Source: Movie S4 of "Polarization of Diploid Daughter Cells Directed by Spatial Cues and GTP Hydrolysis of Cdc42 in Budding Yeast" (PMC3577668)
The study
The authors combine live-cell imaging and mathematical modelling to ask how diploid a/α daughter cells of budding yeast (Saccharomyces cerevisiae) choose the site where they polarize and form their first bud. A daughter has a proximal pole (at the previous division site) and a distal pole (opposite, the former bud tip).

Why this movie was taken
It shows diploid cells homozygous for deletion of both RGA1 (encoding a GTPase activating protein for Cdc42) and BUD8 (encoding a putative distal-pole marker). Left panel: Gic2-PBD-RFP (tdTomato), a reporter for Cdc42-GTP. Right panel: Cdc3-GFP, a septin marking the site and timing of cytokinesis. The panels appear to be the same field in two channels, both in greyscale. Spinning disk confocal, maximum intensity projections of Z-sections 0.4–0.5 µm apart, one image every 2 min, 23–24 °C; 28 frames. No clock or scale bar is visible in the frames supplied.

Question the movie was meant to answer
Where is the Cdc42-GTP reporter over time in these double-mutant cells, relative to the septin signal and the cell poles?

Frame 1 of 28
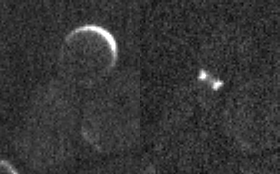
A large-budded a/α yeast cell is close to division, and active Cdc42 still occupies the future daughter's distal cortex. Cdc42 is the GTPase that directs actin and secretion to the growth site. In wild-type diploids, landmark proteins bias its activation through the Rsr1 GTPase module, with Bud8 acting at the distal pole and Bud9 at the proximal one. Rga1 speeds GTP hydrolysis on Cdc42 and is known to keep the old division site inactive. With both Rga1 and Bud8 missing, the experiment asks whether the newborn daughter still polarizes distally, or does so at the division site.

The Gic2-PBD reporter forms a broad crescent around the bud, strongest roughly opposite the neck and fading along its sides, with no clear signal at the neck. Cdc42-GTP can therefore sit distally without Bud8, though this is probably left over from bud growth rather than a new choice of site. Cdc3 appears as two spots lying across the mother–bud axis, as expected for the edges of one septin ring or collar seen side-on. Two split rings would instead be stacked along the axis, so septin splitting, the cue for cytokinesis, is not yet evident. The mother is barely visible, so little active Cdc42 is detectable on her cortex.

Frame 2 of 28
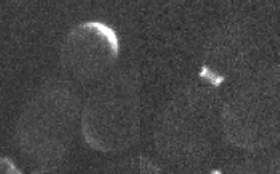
Active Cdc42 is drawing in toward the bud's distal pole just before or around division. In two minutes the Gic2-PBD crescent loses about a third of its length, mainly from its long flank on one side, and what remains lies almost directly opposite the neck. Focusing like this fits Cdc42's known positive feedback, in which Cdc42-GTP recruits more of its own activator through Bem1 and Cdc24, while the remaining GAPs and competition for shared components clear the edges. It happens without Bud8, so a distal bias persists here, probably inherited from bud growth. The crescent also looks thicker, but the first image has the sharper, noisier look of fewer projected focal planes, so only the shortening is likely to be biological; a slight roll of the bud could contribute even to that.

At the neck, Cdc3 shows flared ends joined by a fainter band, as expected for an hourglass collar seen side-on. The filling between the ends may have the same imaging origin, so it is not evidence of septin remodelling. Two separate rings are not resolved, so cytokinesis is not yet clear. No Cdc42-GTP reporter is enriched there, so losing Rga1 has not visibly activated Cdc42 at the division site so far.

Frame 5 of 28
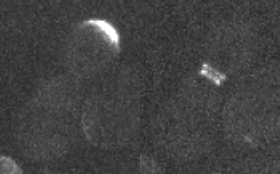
The mother and daughter have entered cytokinesis. Over these six minutes the Cdc3 hourglass resolves into two parallel bands stacked along the mother–bud axis. They are discernible by the fourth frame and clear now, with four bright corners where each ring is seen edge-on. In budding yeast, mitotic-exit signalling triggers this rearrangement, and the actomyosin ring constricts between the two septin rings. The septin rings themselves do not narrow here, as expected, so the movie does not show how far membrane closure has gone.

Active Cdc42 stays at the daughter's distal pole throughout. The Gic2-PBD crescent pulls back slightly along the flank nearer the neck and stays bright, while neither side of the neck gains signal. A distal domain therefore persists through septin splitting without Bud8, probably sustained by positive feedback on inherited Cdc42-GTP. Losing Rga1 has not yet produced detectable activation at the division site, though the daughter's choice of bud site may still lie ahead.

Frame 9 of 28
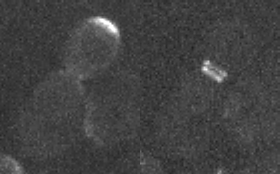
The daughter holds active Cdc42 at her distal pole for about six more minutes, then begins to let it go in the last two. The Gic2-PBD crescent shortens only slightly at first, then abruptly becomes dimmer and narrower, while faint reporter appears around the rest of her cortex, in her cytoplasm and at the neck. Some reporter has probably come off the distal patch as Cdc42-GTP there falls, through weaker feedback or the GAPs that remain besides Rga1. Known mitotic-exit changes lower Cdc42 activation around cytokinesis, which would fit.

The neck signal is the first hint of Cdc42-GTP at the division site, where Rga1 normally blocks it. It is weak and seen in only one frame, but it roughly doubles while her cytoplasm hardly changes; the mother's and a neighbour's edges brighten too, so a focus shift could contribute. Cdc3 remains a stable double ring, stronger on the mother side as it has been since the two halves separated, so this difference is not a new sign of disassembly. The distal decline follows septin splitting by about eight to ten minutes.

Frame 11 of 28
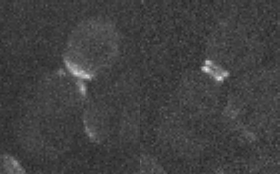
The daughter switches her active Cdc42 from the distal pole to the division site. Two minutes after the distal crescent begins to weaken, only a faint arc remains, while a broad Gic2-PBD band has formed on her side of the neck; by now the distal arc is almost gone and the proximal band is thinner and sharper. No patch travels along her flanks, so Cdc42 is probably switched off at one pole and activated at the other, with shared regulators and the reporter redistributing through the cytoplasm.

The proximal band spans the width of the daughter's Cdc3 ring, so activation appears to include the old division site. Without Rga1, Cdc42-GTP can persist there, and lacking Bud8 may weaken the distal competitor, though this strain cannot separate the two effects. The mother gains smaller patches just outside her ring, on both sides of the neck. This makes the earlier neck hint unlikely to be a focus shift. The septin double ring stays stable, and no new septin ring yet marks a bud site.

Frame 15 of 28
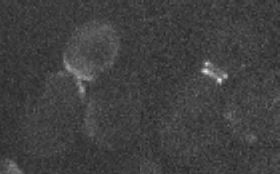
The daughter keeps her active Cdc42 at the division site, but at a lower level, as though the new proximal domain is being held rather than strengthened. The Gic2-PBD band is still strong for the first two minutes, drops over the next four, then stays as a thinner, dimmer arc across the width of her septin ring. Her cytoplasm and the rest of her cortex stay visible or brighten slightly, so bleaching alone is an unlikely cause. Reporter has probably been released as Cdc42-GTP falls, perhaps because Cln–CDK activity is low in early G1, when feedback is known to be weaker, and other GAPs remain.

No distal crescent re-forms; the faint rim is spread around her cortex, so the switch of poles holds. The mother's patches beside the neck persist but fluctuate. The Cdc3 double ring remains, its daughter half fainter than the mother's, which may mean her old ring is starting to disassemble. No new septin ring or bud appears.

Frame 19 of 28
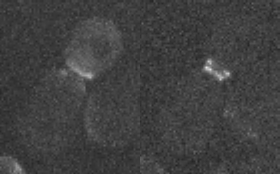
The daughter partly rebuilds active Cdc42 at her division site, so the dimmer state seen earlier was not a steady decline toward losing polarity. Her Gic2-PBD band strengthens over the first four minutes by about a third, filling in across the middle of the neck, and stays strong for one more frame, while her distal cortex forms no crescent. It then slips back most of the way in the last two minutes. Bleaching could not produce the gain, so the domain seems to be fluctuating rather than recovering steadily. Positive feedback probably sustains it with Rga1 absent to oppose it. Rising Cln–CDK activity could contribute, but the movie does not report cell-cycle stage.

In the last frame the band is brightest toward one edge of the neck. One frame cannot distinguish an emerging off-centre bud site from fluctuation. The mother's patch on that side of the neck weakens overall, so the gain in mid-interval is mainly the daughter's. Cdc3 still marks the old double ring, its daughter half detectable chiefly at the edges, and neither a new septin ring nor a bud has appeared.

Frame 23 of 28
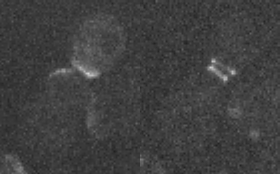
The daughter's Cdc42-GTP domain strengthens again at her division site and becomes lopsided, while the mother polarizes separately beside the same neck. Over these eight minutes the daughter's Gic2-PBD band regains much of its intensity, mainly in the last four. Its peak moves to mid-band for one frame, then stays in the half away from the mother's strengthening patch for three, where the signal is about two to two and a half times that at the opposite edge. The earlier edge bias is therefore more than a single-frame fluctuation; it might mark a domain narrowing toward one site. The band still lies within her old Cdc3 ring, covering chiefly its middle and favoured side, so activity has not left the former division site, as expected if Rga1 normally excludes it. Her distal cortex remains without a crescent.

The mother's patch on the other side of the neck nearly doubles within two minutes and spreads into an arc along her cortex, as her other patch fades to background. This looks like competition for shared polarity factors, with one site winning, although erratic flashes around the neck before a stable cluster forms are also described in other mother cells (PMC3730058). Her arc lies outside the old ring, unlike the daughter's band. The old Cdc3 double ring persists, and neither cell shows a new septin ring or bud, so bud sites are not yet confirmed.

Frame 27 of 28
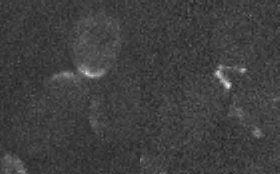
The daughter is breaking away from her mother, hinging open while one edge of the neck still joins them. Within two minutes the parallel Cdc3 rings swing into a V, widen slightly over the next two and then hold. Abrupt opening fits turgor forcing apart a weakened septum, probably digested by chitinase and glucanases that daughters are known to produce. The septum itself is unlabelled, but cytokinesis must be essentially complete.

The daughter's Gic2-PBD band turns with her old ring and bows outward inside it. Active Cdc42 therefore sits on her own former division-site cortex, confirming that it is not the mother's signal. The bowing probably reflects released wall rounding up; it could precede budding, but no bud or new septin ring is evident. The band's peak wanders from the opening edge to the middle and hinge side, so the edge bias I favoured earlier was not stable. The mother keeps her arc just outside her ring, beside the hinge.

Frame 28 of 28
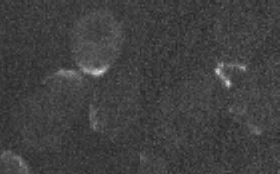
The daughter ends the movie still polarized at her old division site, about 36 minutes after Cdc42-GTP appeared there. Little changes in these two minutes. Her Gic2-PBD band stays bright and bowed within her Cdc3 ring, but its peak moves from the hinge side back to the middle and opening side. Activity therefore still fluctuates within a stable domain, probably through positive feedback and local competition, rather than settling at one point. Her distal cortex shows no crescent.

The mother's arc persists beside the hinge, outside her ring, and looks slightly broader, though within the usual flicker. The V of old septin rings keeps about the same angle, so separation has paused at the hinge.

Neither cell has a new septin ring or clear bud, so the movie shows where this daughter polarizes, not where she finally buds. Her choice fits loss of Rga1 protection at the division site plus a weakened distal competitor, but single mutants are needed to separate those contributions.

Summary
Cdc42-GTP marks where a yeast cell directs growth, and positive feedback, GAPs and pole landmarks help place it. Times run from frame 1. At 0–2 min, the daughter-to-be carries a distal Gic2-PBD crescent, probably inherited from bud growth. Cdc3 splits into two rings by 6–8 min, signalling cytokinesis, while the crescent persists without Bud8. It weakens at 16 min. By 18 min a band lies at the daughter's division site, and by 20 min the distal arc is almost gone. No patch travels between the poles, so one domain probably disassembles as another assembles. The proximal band dims by 28 min, rises again by 32–34 min, then fluctuates but never disappears; from 40 to 44 min it is skewed to one side of the ring. The mother forms patches on both sides of the neck, outside her ring; around 38 min one strengthens into an arc as the other fades. By 46–48 min the cells have hinged apart, opening the septin rings into a V. At 54 min the daughter is still polarized proximally, without a new septin ring or clear bud.

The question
In this daughter, Cdc42-GTP is distal through septin splitting (frames 1–5), leaves that pole around frames 9–11, and then occupies the proximal pole until the end. The proximal band lies within her old Cdc3 ring, spanning it at first and later favouring one part (frames 11–23). The opened neck in frames 24–28 confirms that this is her own former division-site cortex, while the mother's arc lies outside her ring. The movie answers clearly where the reporter goes in this daughter, but only partly for the strain: one daughter is followed and no final bud is seen. The study's companion movies help. The wild-type daughter also loses her distal crescent briefly, then restores it distally. The *bud8Δ* daughter polarizes proximally but beside her ring. One *rga1Δ* daughter moves to the old ring and another stays distal. This suggests that losing Bud8 weakens the return to the distal pole and losing Rga1 permits activity inside the ring, but single cells cannot establish it.

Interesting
1. The mother also lacks Rga1, yet her stable arc forms beside her old ring, not inside it. Daughter-specific landmarks such as Bud9, or other inhibitors in the mother, could explain this; Gps1 is known to restrain Cdc42 at the division site in parallel with Rga1 (PMC3582507). I am confident of the positions in this pair, but not of the cause. Score many pairs, with and without *BUD9*, *GPS1* or the other GAP genes.

2. The daughter's proximal band is strong, falls by about a third around 28 min, rises by 32–34 min and slips again at 36 min. This could reflect two phases of Cdc42 activation in G1 (PMC7328677), or simply fluctuation of a domain not yet committed. Confidence in two phases is low, since the rise is not steady and focus could contribute. Quantify it alongside a Whi5 reporter, then alter Cln–CDK activity.

3. The mother's patches fluctuate on both sides of the neck before one wins (frames 11–23). Competition for shared polarity factors could cause this, or each patch could follow local cues independently. Confidence is low from one cell. Image Bem1 or Cdc24 faster, and locally recruit Cdc24 by optogenetics to test whether strengthening one patch weakens the other.

